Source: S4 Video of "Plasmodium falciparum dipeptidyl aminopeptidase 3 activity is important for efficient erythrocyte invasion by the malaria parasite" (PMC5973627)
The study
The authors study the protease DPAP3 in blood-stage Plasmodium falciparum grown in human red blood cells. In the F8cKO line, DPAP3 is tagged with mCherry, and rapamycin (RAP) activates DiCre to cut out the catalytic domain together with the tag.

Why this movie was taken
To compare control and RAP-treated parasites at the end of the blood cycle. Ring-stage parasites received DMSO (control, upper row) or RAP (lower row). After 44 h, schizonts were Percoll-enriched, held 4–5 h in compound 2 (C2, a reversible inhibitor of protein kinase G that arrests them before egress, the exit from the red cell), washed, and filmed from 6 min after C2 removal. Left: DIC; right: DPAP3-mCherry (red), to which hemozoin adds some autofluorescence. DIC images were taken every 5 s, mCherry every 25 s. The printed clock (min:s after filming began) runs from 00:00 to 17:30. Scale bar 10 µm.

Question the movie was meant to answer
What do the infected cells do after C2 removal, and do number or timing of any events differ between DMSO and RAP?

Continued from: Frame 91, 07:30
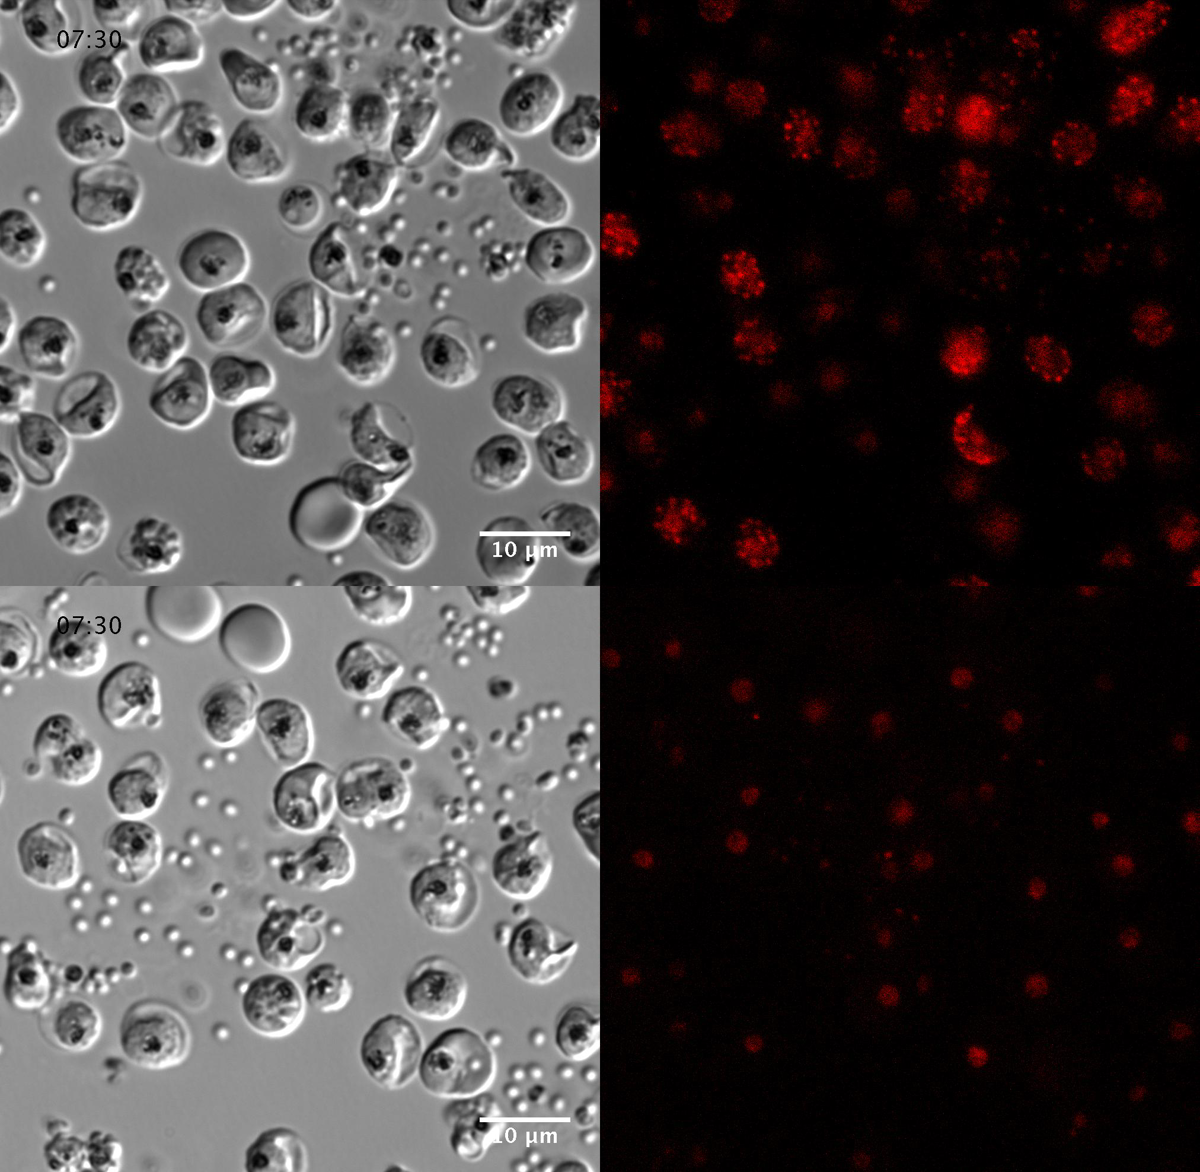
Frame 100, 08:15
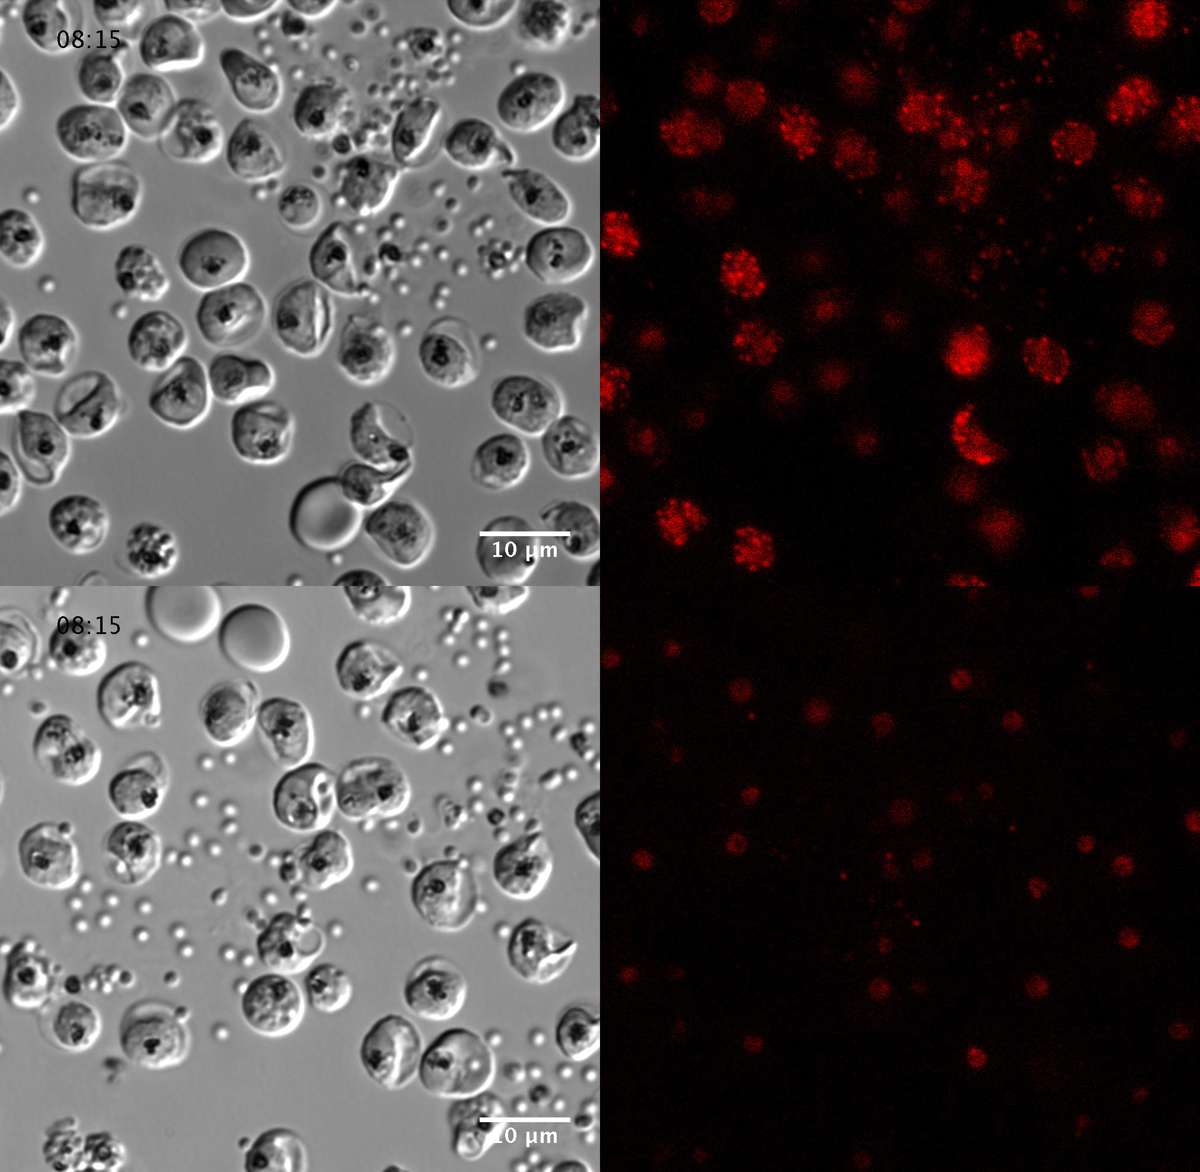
The control culture continues egress, with two new ruptures close together, while I see no clear new burst after RAP. A small, round control schizont with bright, fairly uniform DPAP3-mCherry lost its outline around 07:40 and left loose merozoites among its neighbours. Its compact signal weakened by 07:50 and had broken into scattered puncta by 08:15. At almost the same time, between 07:35 and 07:45, the large lumpy double schizont at the control's field edge lost its bright outline and opened. Some of its merozoites spread, but most stayed packed around the pigment, and by 08:15 its DPAP3-mCherry had fallen by about a quarter relative to intact cells. A fall while merozoites are still together suggests partial release of tagged protein, though defocus could contribute.

Several lumpy control schizonts and at least one rounded RAP-treated schizont remain intact, so the final step of red cell membrane breakdown is still poorly synchronised despite shared C2 release. The RAP-treated group that loosened at the field edge is still clumped. Because the control double schizont now leaves a clump too, incomplete dispersal is not peculiar to cells lacking DPAP3; membrane remnants probably hold merozoites in both.

The tally is now about six control and six or seven RAP-treated ruptures, too similar and too few to show a difference.

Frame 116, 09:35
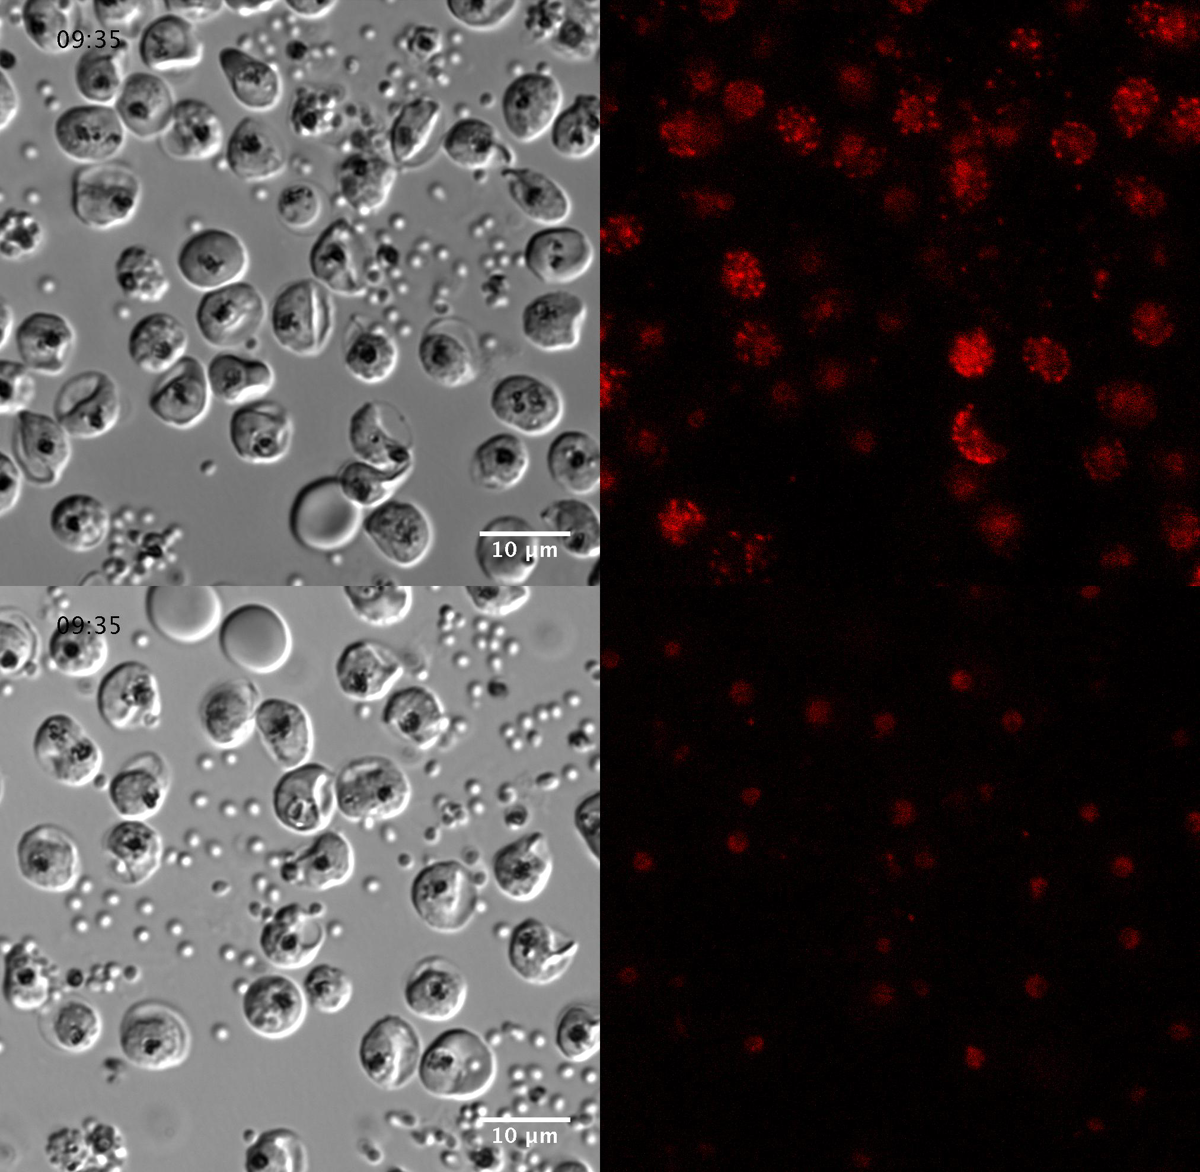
Egress continues in both cultures, with at least one new rupture in each. The lumpy control schizont near the field edge held its cluster until about 09:15, then opened, scattering merozoites around its hemozoin-bearing residual body by 09:35. Its DPAP3-mCherry was still compact and bright at 09:05, and now persists as faint dispersed puncta. After RAP, a schizont beside the free merozoites also opened by about 09:20, leaving merozoites and dark pigment, again without DPAP3 puncta.

Two other control schizonts changed state abruptly. One at the field edge became a cluster of distinct merozoites by 08:55, and another by 09:05; neither has dispersed widely. In other work, sudden loss of the cell's DIC contrast with merozoites becoming visible marks vacuole breakdown inside a red cell that has yet to rupture [PMC5500368], although a ruptured cell with membrane remnants would look similar. Between 08:40 and 09:30 the field-edge cluster lost nearly half its DPAP3-mCherry while its merozoites stayed packed, and the second lost about a third; intact neighbours did not dim. Partial release of DPAP3 around vacuole breakdown explains this better than dispersal or bleaching.

With about seven control and eight RAP-treated ruptures, neither count nor timing clearly differs.

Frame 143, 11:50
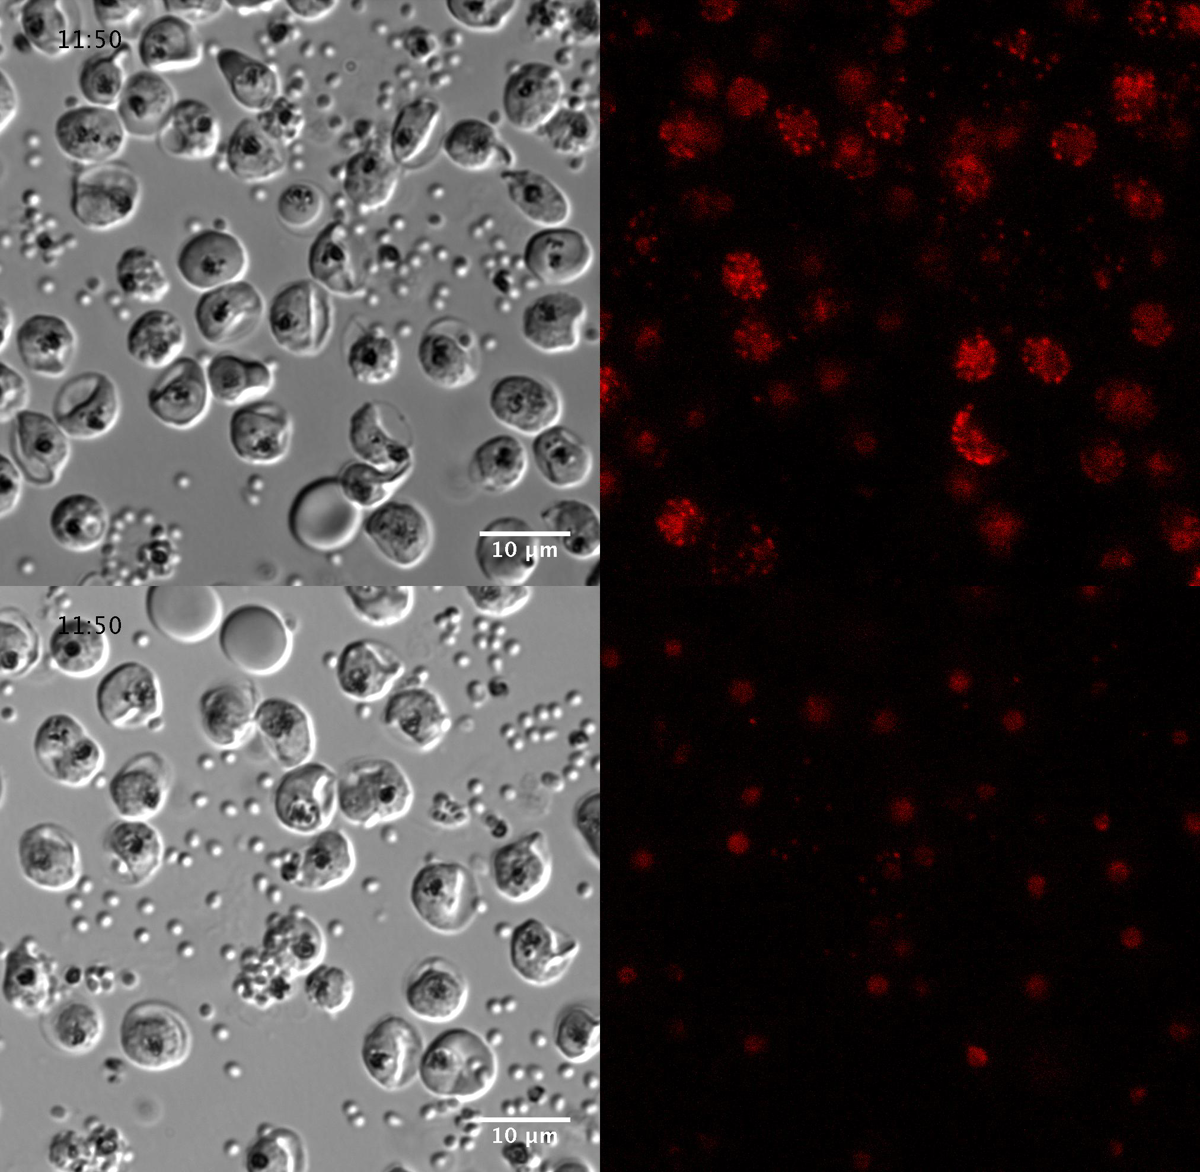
Egress continues in both cultures, with control schizonts leading this interval. The merozoite cluster at the control's field edge stayed together until 09:55, then scattered by 10:20, and its already dimmed DPAP3-mCherry fell further into faint, separated puncta. A minute's delay followed by abrupt release supports the earlier reading of freed merozoites inside a still-intact red cell. Another field-edge control schizont burst between 10:20 and 10:25. The other distinct control cluster held until 11:05, jumped about 3 µm by 11:10, then came to rest against a neighbour by 11:40 with its puncta still grouped. Such lateral displacement often accompanies egress in other work [PMC5500368], so recoil from partial rupture could explain it.

After RAP, one rounded schizont was displaced and broke open at about 09:40, after nearly seven minutes in the rounded state, but its merozoites remain clumped against a neighbour two minutes later. In that neighbour, merozoites that had been packed into a crescent spread through the whole red cell between 09:50 and 09:55. The cell itself stayed intact, so this is probably vacuole breakdown, occurring without DPAP3's catalytic domain. The clump may be held by membrane remnants or adhesion. Because controls also leave loose clusters, this is not evidence of a DPAP3 defect.

Many schizonts in both rows remain intact, and intact controls keep bright puncta. Visible ruptures now number about nine in each culture, still showing no clear difference.

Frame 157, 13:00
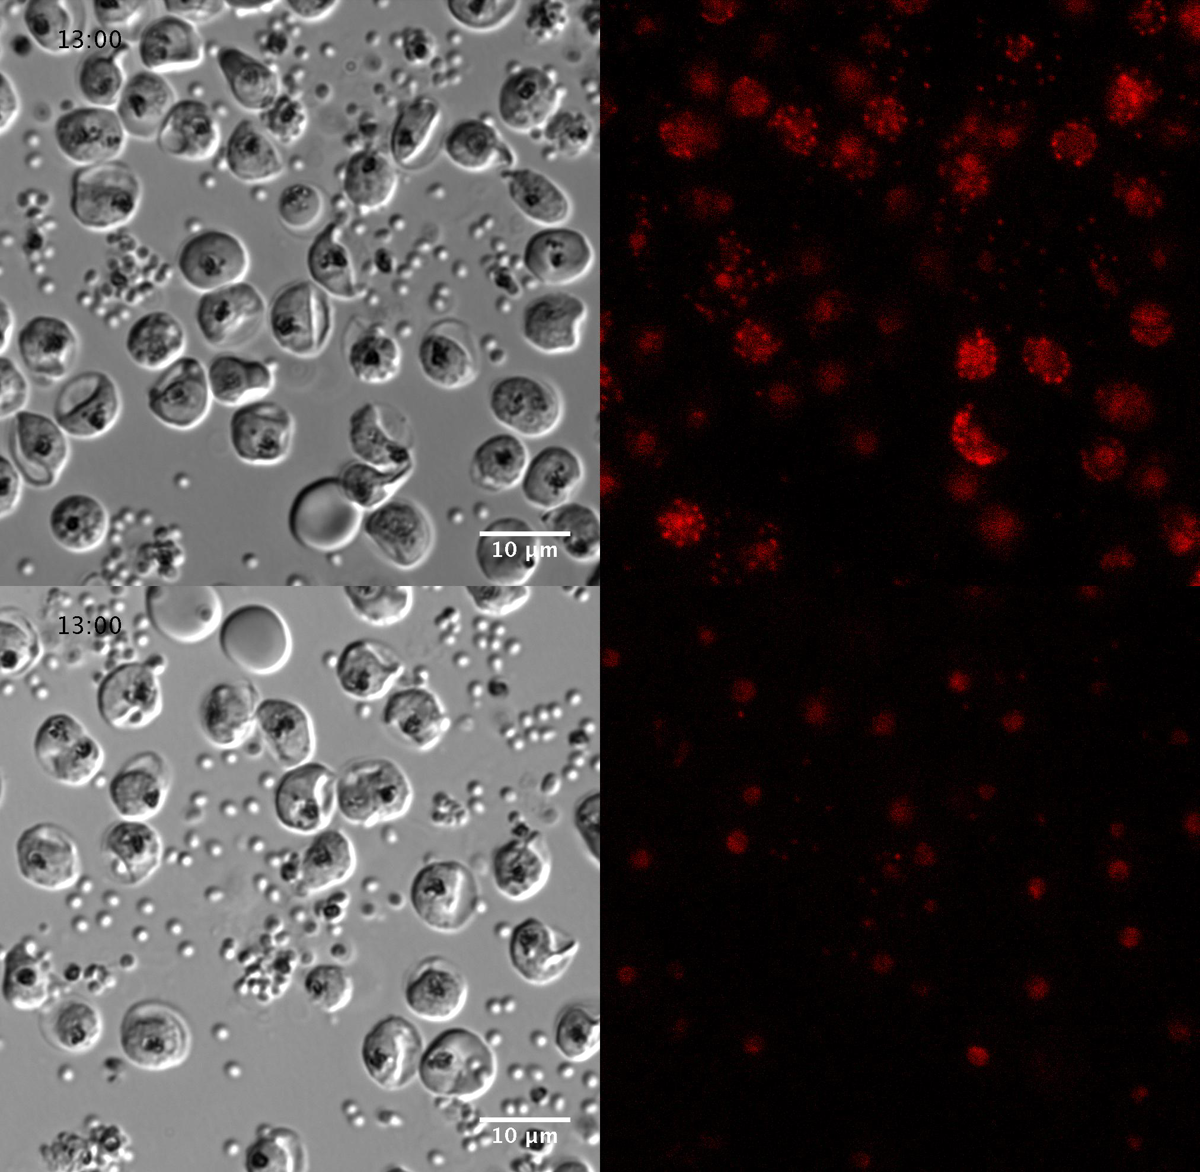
Egress continues in both cultures, with abrupt rupture following the long wait. In the control, the lumpy schizont with bright DPAP3-mCherry kept its compact cluster until 12:35, then scattered by 12:50. Its signal was still high at 12:25 and fell into faint, separated puncta as it burst, while intact neighbours stay bright; a release in the last seconds before rupture would fall between fluorescence samples.

After RAP, the schizont beside the persistent merozoite clump burst between 12:10 and 12:15, a little over two minutes after its merozoites spread through the red cell, and a compact one near the field edge burst between 12:35 and 12:50, spreading merozoites quickly. The dim spot in the first now coincides with its displaced dark residual body, supporting hemozoin autofluorescence rather than leftover DPAP3.

The clump remains although the neighbour it leaned on has gone, so adhesion to that cell cannot be what holds it; membrane remnants or contacts between merozoites are likelier.

With about ten control and 11 RAP-treated ruptures, neither number nor timing clearly differs, and merozoites lacking DPAP3 still disperse.

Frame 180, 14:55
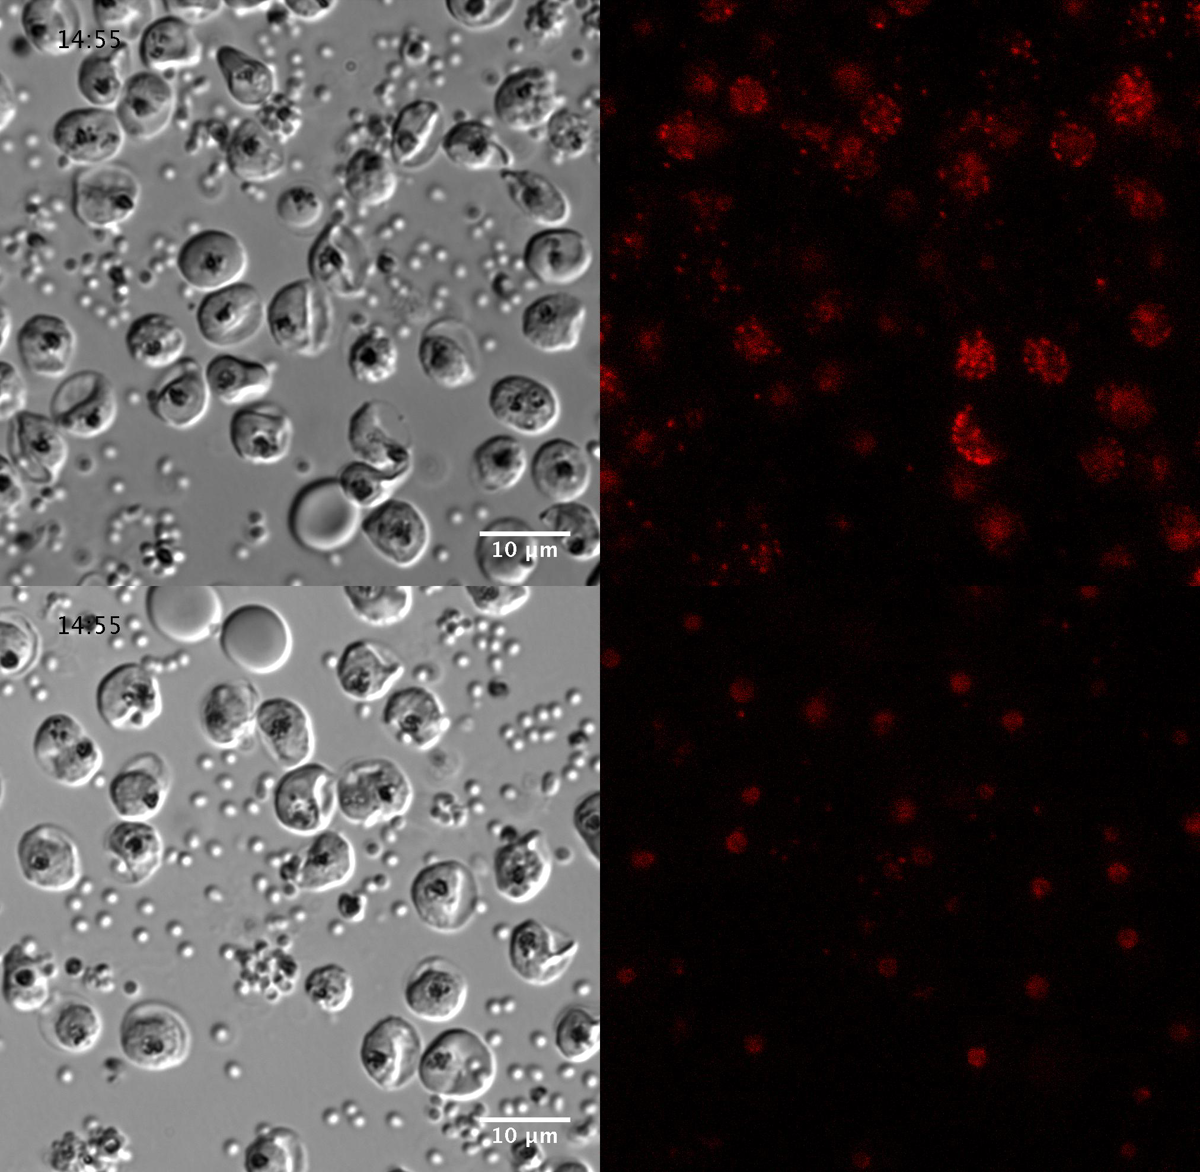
The control culture supplies this interval's clear egress events, while I see no definite new rupture after RAP. A control schizont beside an earlier burst scattered its merozoites by about 13:20. It had been rounded since about 07:00, so it waited some six minutes between rounding and rupture. Its DPAP3-mCherry image was still compact then, but had become faint dispersed puncta by 13:40; the lag fits the slower fluorescence sampling. Another lumpy control cell, in a crowded group, was intact at 13:40 and had opened into loose merozoites by 13:45. Its DPAP3 puncta were still clustered at 13:15 and were faint and scattered by 14:05.

A third control schizont abruptly lost the pale rim around its merozoites between 14:50 and 14:55, yet they stay packed with bright DPAP3. Its red cell membrane may have collapsed or become leaky, though a focus shift could look similar.

After RAP, the old clump has barely spread, and a small schizont remains intact beside it. Many cells persist in both rows, probably less mature ones. At about 12–13 control and 11 RAP-treated ruptures, a pause in one field does not show a DPAP3-dependent delay.

